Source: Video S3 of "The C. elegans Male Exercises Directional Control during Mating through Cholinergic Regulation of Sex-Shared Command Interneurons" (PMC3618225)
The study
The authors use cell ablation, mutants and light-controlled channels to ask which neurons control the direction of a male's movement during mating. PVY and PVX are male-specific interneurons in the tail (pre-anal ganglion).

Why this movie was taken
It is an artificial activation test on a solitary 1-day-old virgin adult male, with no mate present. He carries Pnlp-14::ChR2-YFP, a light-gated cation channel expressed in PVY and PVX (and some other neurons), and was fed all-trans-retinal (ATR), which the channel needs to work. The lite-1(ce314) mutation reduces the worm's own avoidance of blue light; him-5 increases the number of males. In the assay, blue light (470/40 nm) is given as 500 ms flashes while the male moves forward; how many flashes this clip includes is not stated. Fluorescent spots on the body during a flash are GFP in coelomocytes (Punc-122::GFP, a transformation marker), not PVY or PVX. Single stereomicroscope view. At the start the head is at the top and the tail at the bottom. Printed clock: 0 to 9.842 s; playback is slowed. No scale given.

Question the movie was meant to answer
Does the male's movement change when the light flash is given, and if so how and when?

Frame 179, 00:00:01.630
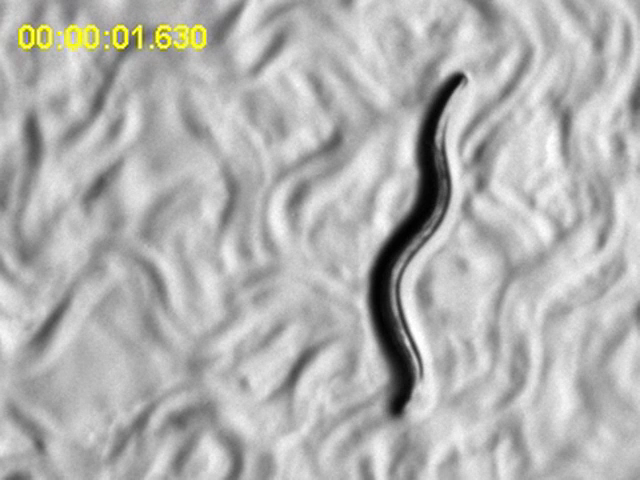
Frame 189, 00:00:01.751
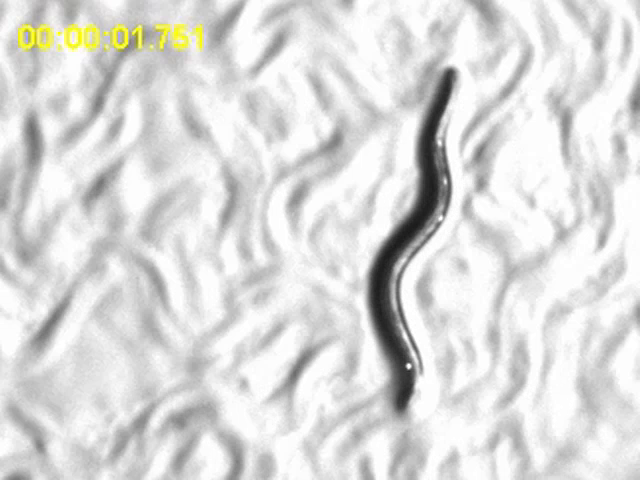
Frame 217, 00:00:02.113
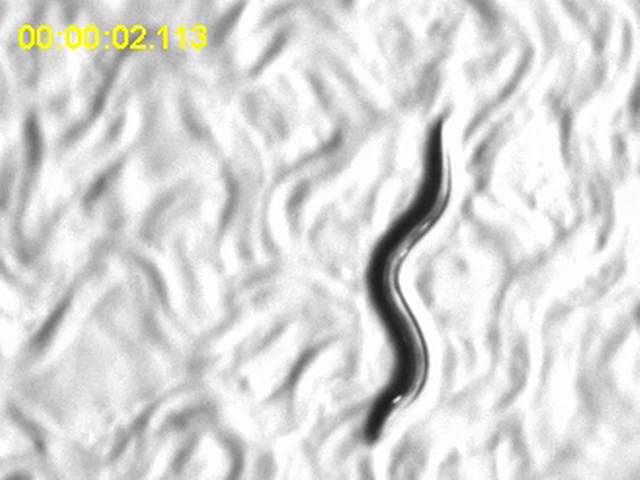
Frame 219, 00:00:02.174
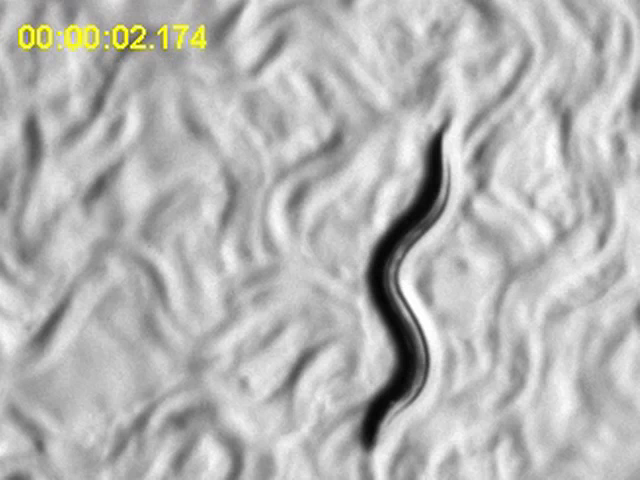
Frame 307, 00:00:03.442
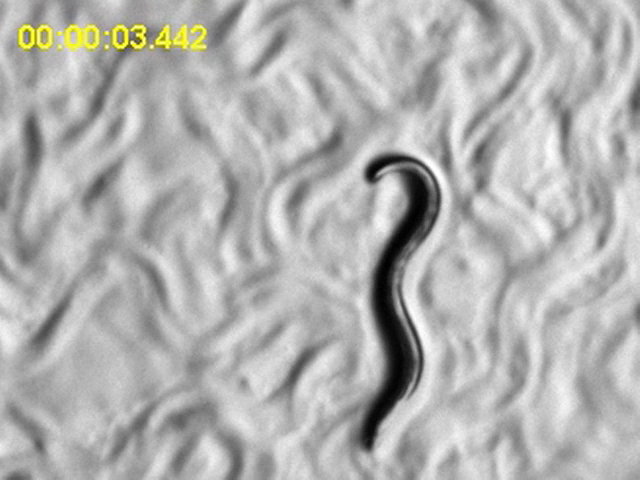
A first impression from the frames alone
Head rhythm may pause during the reversal and resume on the alternate side, so turn side follows head phase at light onset. Seen in frames: the deep head bends after the two reversals go to opposite sides, so this is not a fixed-side turn. Just before flash 1 (1.63-1.75 s) the head tip bends toward one side of the travel direction, and the bend after that reversal (about 3.1-3.6 s) goes to the other side. At flash 2 (7.85-7.97 s) the head is bent to the opposite side, and the later bend (9.06-9.54 s) again goes to the side opposite the bend at onset. Without light, opposite head swings were about 0.8-1 s apart; across a reversal the next opposite swing comes about 1.4-1.7 s later. Inference: the backward command may hold the head oscillator at its current phase and release it where it stopped, so the light sets when he turns and the stored head phase sets which way. Established knowledge: sharp turns after long reversals are usually ventrally biased in hermaphrodites, so an alternating side would be notable. Only two trials; the match could be chance (about 1 in 4 if turn side is random) or set by the existing body bends.

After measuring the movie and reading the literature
Reversing male's body wave rewinds before turning
In both light-triggered reversals of one male worm, the body wave ran backward through earlier shapes and the head did not stay bent as it was at light onset; what decided the opposite sides of the two later turns remains untested.

What could not be shown comes first. Two reversals of one male cannot test what sets turn side, and posture cannot reveal a paused neural rhythm. A test of whether the head itself replays its past succeeded in one reversal and failed in the other: at flash 1 the head stopped straight (-1 to +6 deg) where replay predicts a bend of about -50 deg.

The first reader's sides are right in 2 of 2. The head points right at flash 1 and the later deep bend is left (+112 deg); it points left at flash 2 and the later bend is right (-90 deg). The proposed pause at the onset posture is absent in 2 of 2: the head changes side while he backs. The reading that the head posture is held is therefore contradicted; a hidden stored rhythm is untested.

What is seen instead is a rewind of the body. The wave runs tail to head by roughly 0.5-0.75 cycle in both reversals, whatever body window is used. Shapes from up to about 1.6 s before the flash return. The front of the body stays on average 2-3 px from its earlier track, in a body 26 px wide, closer than a rigidly dragged shape in 13 of 16 and 16 of 16 frames. He stands still mostly after backing, then leaves the track with a deep bend. In reversal 2 that bend is an old right bend drawn back to the neck and deepened. In reversal 1 he had backed into an old right bend, and then swung left.

Rewinding alone may explain the opposite sides, but that is inference, about 40%. Against it, body phase was nearly equal at both onsets and both stops, and yet he turned left once and right once. The front fifth of the body, an added turning drive, a stored head rhythm or chance could each decide.

In the no-retinal male and the receptor mutant, the wave runs on through 4 of 4 flashes, so the rewind goes with the reversal. The paper plots direction and distance in Figs 3, 4 and S2 and nothing on the head (Figs 1, 2, 6 and S1). The same sequence of backward-running phase and then a head-curvature pulse is in PMC5030097, retracing and veering in PMC3391229, and suppressed head sweeps in PMC3614513.

Verdict: real sides, n = 2; head-pause reading not supported; rewind already known. Little is new.

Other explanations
(1) Head posture frozen at onset phase: about 3%; contradicted in 2 of 2. (1b) A hidden head rhythm stored while the head is moved by other means: about 15%; fits both turn sides and the straight head at flash 1, and is untested without imaging of head motor neurons. (2) Head follows the track passively or relaxes, with active head sweeps suppressed: about 40%, overlaps the rewind and fits the straight head at flash 1; sweep suppression in backing is known (PMC3614513). (3) Side is chance over two trials: about 35%, cannot be excluded. (4) Fixed ventral side: about 5%; two opposite sides argue against it unless he rolled, but dorsal/ventral was not scored. (5) Light alone changes head rhythm: about 3%; head keeps swinging through 2 of 2 flashes without ATR. (6) Splices or stage motion: stage moves at about 5.6-6.5 s, between trials, and duplicates were removed. Rivals overlap, so the figures do not sum to one.

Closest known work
Nearest: PMC5030097 (opened passages), 91 heat-shock escapes: body-wave phase decreases in the reversal, then turns forward again with a head swing and head-curvature pulse. Same sequence; differs in trigger and in full omega turns, mostly ventral. PMC3391229 (opened passages): on reversal the worm often retraces part of its track, then veers abruptly (citing Zhao 2003). Same retracing. PMC3614513 (opened passages): head sweeps suppressed in touch-evoked backing; short reversals mostly end in shallow bends; touch-evoked omega turns all ventral (n >= 250). Found in searches, not opened: PMC5780044, PMC8560089, PMC7338056, PMC6010301. Left as new: only a description in one PVY/PVX-driven male; the phase-to-side rule was not found in eight searches but is also not shown here.

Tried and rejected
Head frozen at onset angle: rejected 2 of 2. Head replays its own past: held in 1 of 2; flash 1 ended straight, against it. My earlier claim that head replay beat frozen in both trials is narrowed: at flash 1 the gain is small and a straight head fits best. Body phase alone predicts side: rejected by the one contrast available. Rigid drag of the onset shape: rejected, weakly at flash 1. Extra reversals in S4 and S7: none. Dorsal/ventral not scored. Swing-delay claim left aside: natural intervals vary too much.

